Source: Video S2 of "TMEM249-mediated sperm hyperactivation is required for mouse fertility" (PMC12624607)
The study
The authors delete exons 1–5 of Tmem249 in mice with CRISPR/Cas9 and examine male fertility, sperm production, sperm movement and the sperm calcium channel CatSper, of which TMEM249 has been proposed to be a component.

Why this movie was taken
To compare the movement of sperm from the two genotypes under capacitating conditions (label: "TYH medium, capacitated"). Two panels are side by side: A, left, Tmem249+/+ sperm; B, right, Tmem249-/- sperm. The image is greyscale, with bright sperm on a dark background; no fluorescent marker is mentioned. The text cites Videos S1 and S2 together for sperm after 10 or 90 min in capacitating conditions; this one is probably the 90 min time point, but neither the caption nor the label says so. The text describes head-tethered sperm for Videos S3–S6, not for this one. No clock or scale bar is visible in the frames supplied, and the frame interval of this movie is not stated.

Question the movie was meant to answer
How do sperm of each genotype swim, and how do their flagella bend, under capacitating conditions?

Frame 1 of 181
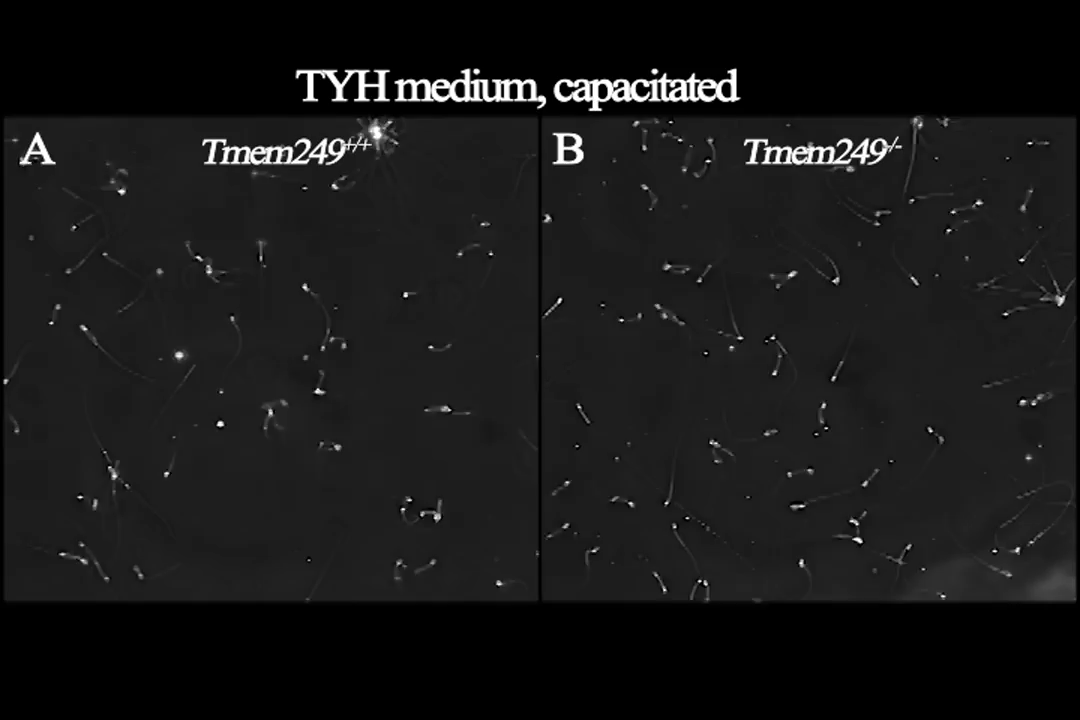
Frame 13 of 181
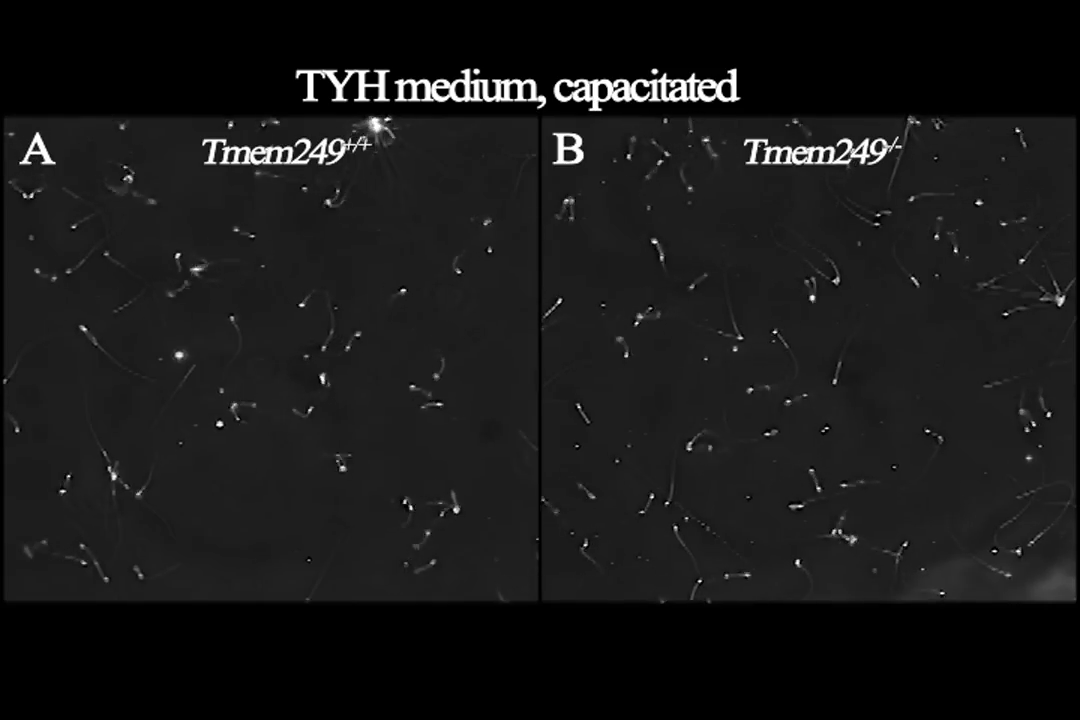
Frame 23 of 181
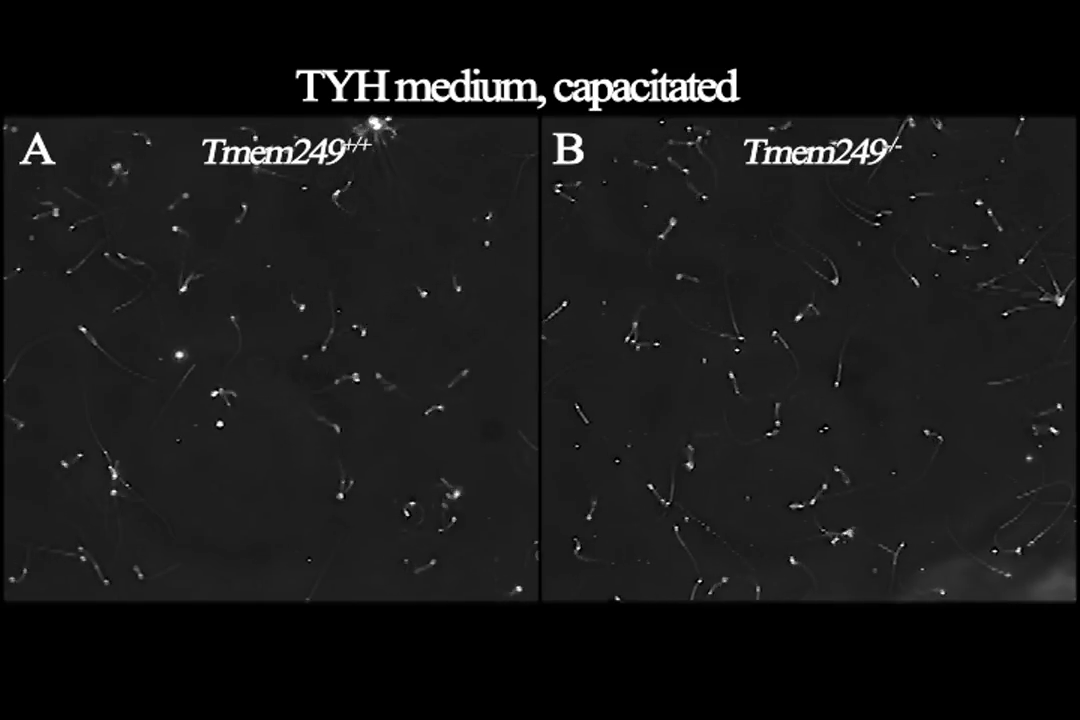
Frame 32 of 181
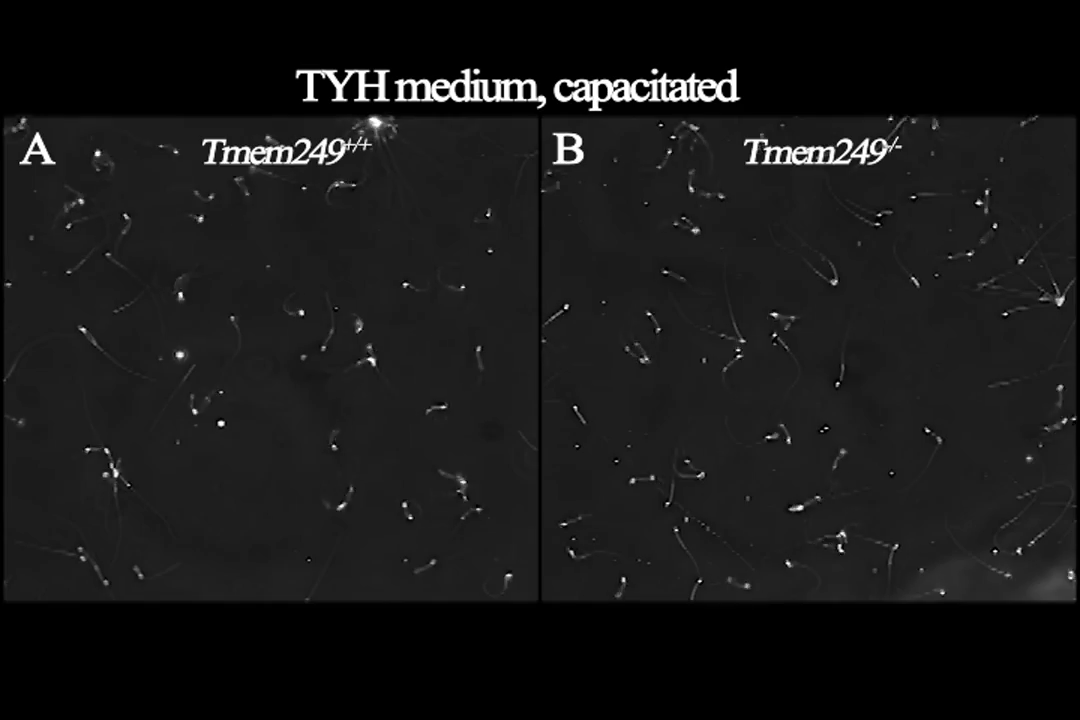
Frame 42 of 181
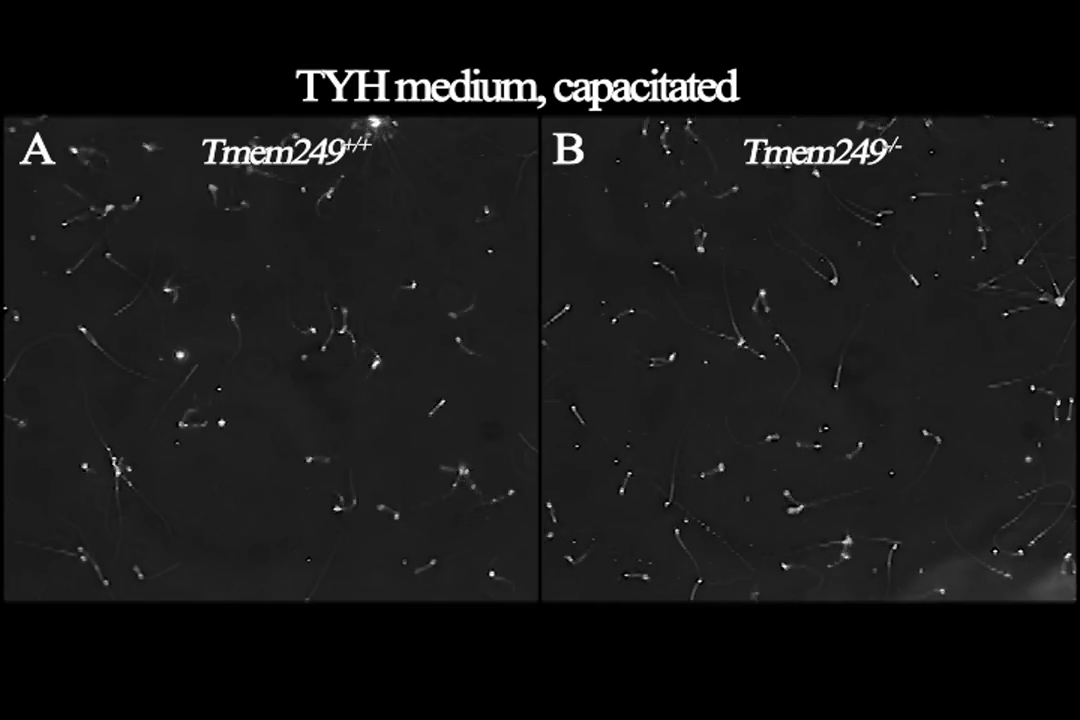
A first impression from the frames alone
Each knockout sperm keeps its own turning side for about three laps, yet both senses of rotation coexist in one field. The frames show clockwise and counterclockwise knockout circlers side by side, each retracing nearly the same circle with almost no shift of its centre. Flow or stage drift would turn all cells alike, so the direction belongs to the cell. In mouse sperm that do not roll, circling sense is reported to follow which face of the head is up. The inference is that each knockout cell is locked on one face, so the clearest defect in this movie may be failed rolling rather than a shallow beat. Whether calcium entry through CatSper is needed for rolling remains open.

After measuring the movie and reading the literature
Mutant sperm circle in place, either way round
At 21 circling sites scored among sperm lacking TMEM249, none showed a lasting change of direction, with about 11 turning clockwise and 10 counterclockwise; sperm that never flip over would do this, but flipping could not be seen in this movie.

What could not be tested comes first. The idea that each knockout sperm is locked on one face needs hook side against turning sense, and roll counts in both genotypes. The first was tried and gave no rule; the second cannot be done in these frames. Face-locking and failed rolling therefore remain inference.

The observation stands. A projection over time shows about twenty closed rings in the knockout panel and wandering tracks in the wild type. At 21 of 21 scored knockout sites the direction shows no sustained reversal, about 11 clockwise and 10 counterclockwise. Some sites are cut by the edge or hold several cells. Eight clean cells, four each way, made 2.4 to 3.6 laps without smoothed backtracking; six completed three. Their centres moved 1 to 8 pixels per lap against radii of 16 to 26, so centres do drift. Four other sites gave backtracking or conflicting counts from automatic following, and another could not be followed; these rest on weaker evidence. Opposite neighbours rule out flow and stage drift.

The contrast with wild type is of degree. Two wild-type sites kept one sense for 100 frames or more before breaking, and another changed direction; no wild-type rate was obtained. Video S1, labelled uncapacitated, repeats both senses at seven knockout sites, of which four look like free circlers, two each way.

For the interpretation: non-rolling sperm circle according to cheek, without exception in more than 50 wild-type cells. Against it: averaged heads gave mostly sub-pixel offsets that did not mirror with sense. Doubled midpieces show that frames mix beat phases, so this neither supports nor refutes it. Nothing shows failed rolling 'rather than' an altered beat. The paper's stiff midpiece may be the cause, although CatSperzeta-null sperm are stiff and still rotate. Whether CatSper drives rolling is contested.

The source paper reports about 90% circular motion (Fig 1I) and draws the rings, apparently in this field (Fig S4D), without direction or rolling. The nearest paper opened, on the same gene, already describes the circulating path as typical of CatSper-deficient sperm that cannot roll. What is left as new is one descriptive number from one field: a near-even, lasting split of turning sense. It is a real observation with an explanation already in print, of low interest until hook side is read at higher magnification.

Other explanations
Rivals 1 and 5 can hold together with the best explanation, so the figures do not sum to 100%. 1) Stiff midpiece and narrow beat keep the sperm planar and so stop rolling (upstream cause): 50%. For: Fig 1J and the text on tethered sperm. Against: CatSperzeta-null sperm are stiff but rotate, and migrate linearly in viscous medium. 2) Surface hydrodynamics without face-locking: 8%; one wall would give one sense, and which wall each cell swims at was not measured. 3) A fixed beat bias per cell, unrelated to cheek: 15%; not excluded, since the head test gave no rule. 4) Flow, stage drift or display: below 1%; opposite senses coexist next to each other. 5) Loose attachment of the head: likely for tight spinners (k here; C and G in S1), unlikely for rings of 16-26 px radius whose centres drift. 6) Rolls hidden between frames, in pairs: 5%; not testable in blurred frames.

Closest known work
Nearest: PMC10055175 (opened; CATSPERtheta, the same gene): null sperm show a circulating path, 'a typical pattern observed for CatSper-deficient sperm that cannot roll along the axis', citing Miki and Clapham 2013 (not available). Same gene, path and inference; the passages read give no turning sense, so only the near-even split and its persistence are left. PMC4354980 (opened): non-rolling wild-type sperm circle either way according to cheek; differs in genotype, and rolling was little changed without added calcium. PMC5362262 (opened): cites a rolling defect in CatSper1-null sperm; CatSperzeta-null sperm are stiff yet rotate. PMC9502204 (opened): restates the cheek rule, says a CatSper role in rolling was disproven elsewhere, and that clockwise path chirality is lost without CatSper or EFCAB9. PMC9835897, its source, could not be opened. PMC7136151 (abstract only): Kif9 mutant sperm with an asymmetric waveform also circle.

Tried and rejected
Hook side from averaged heads: offsets mostly sub-pixel, no consistent relation to sense, some counter to a mirror rule. Head flicker: intensity scatter computed but not analysed as a roll signal; frames are blurred over the beat, with doubled midpieces. Frame-blending fit: two neighbours explain only 34-44% of a frame, inconclusive. Wild-type linking: 3 usable tracks, not used. Followers for q and e failed. Miki and Clapham 2013 and the opposing human-sperm paper were not found in the open collection.

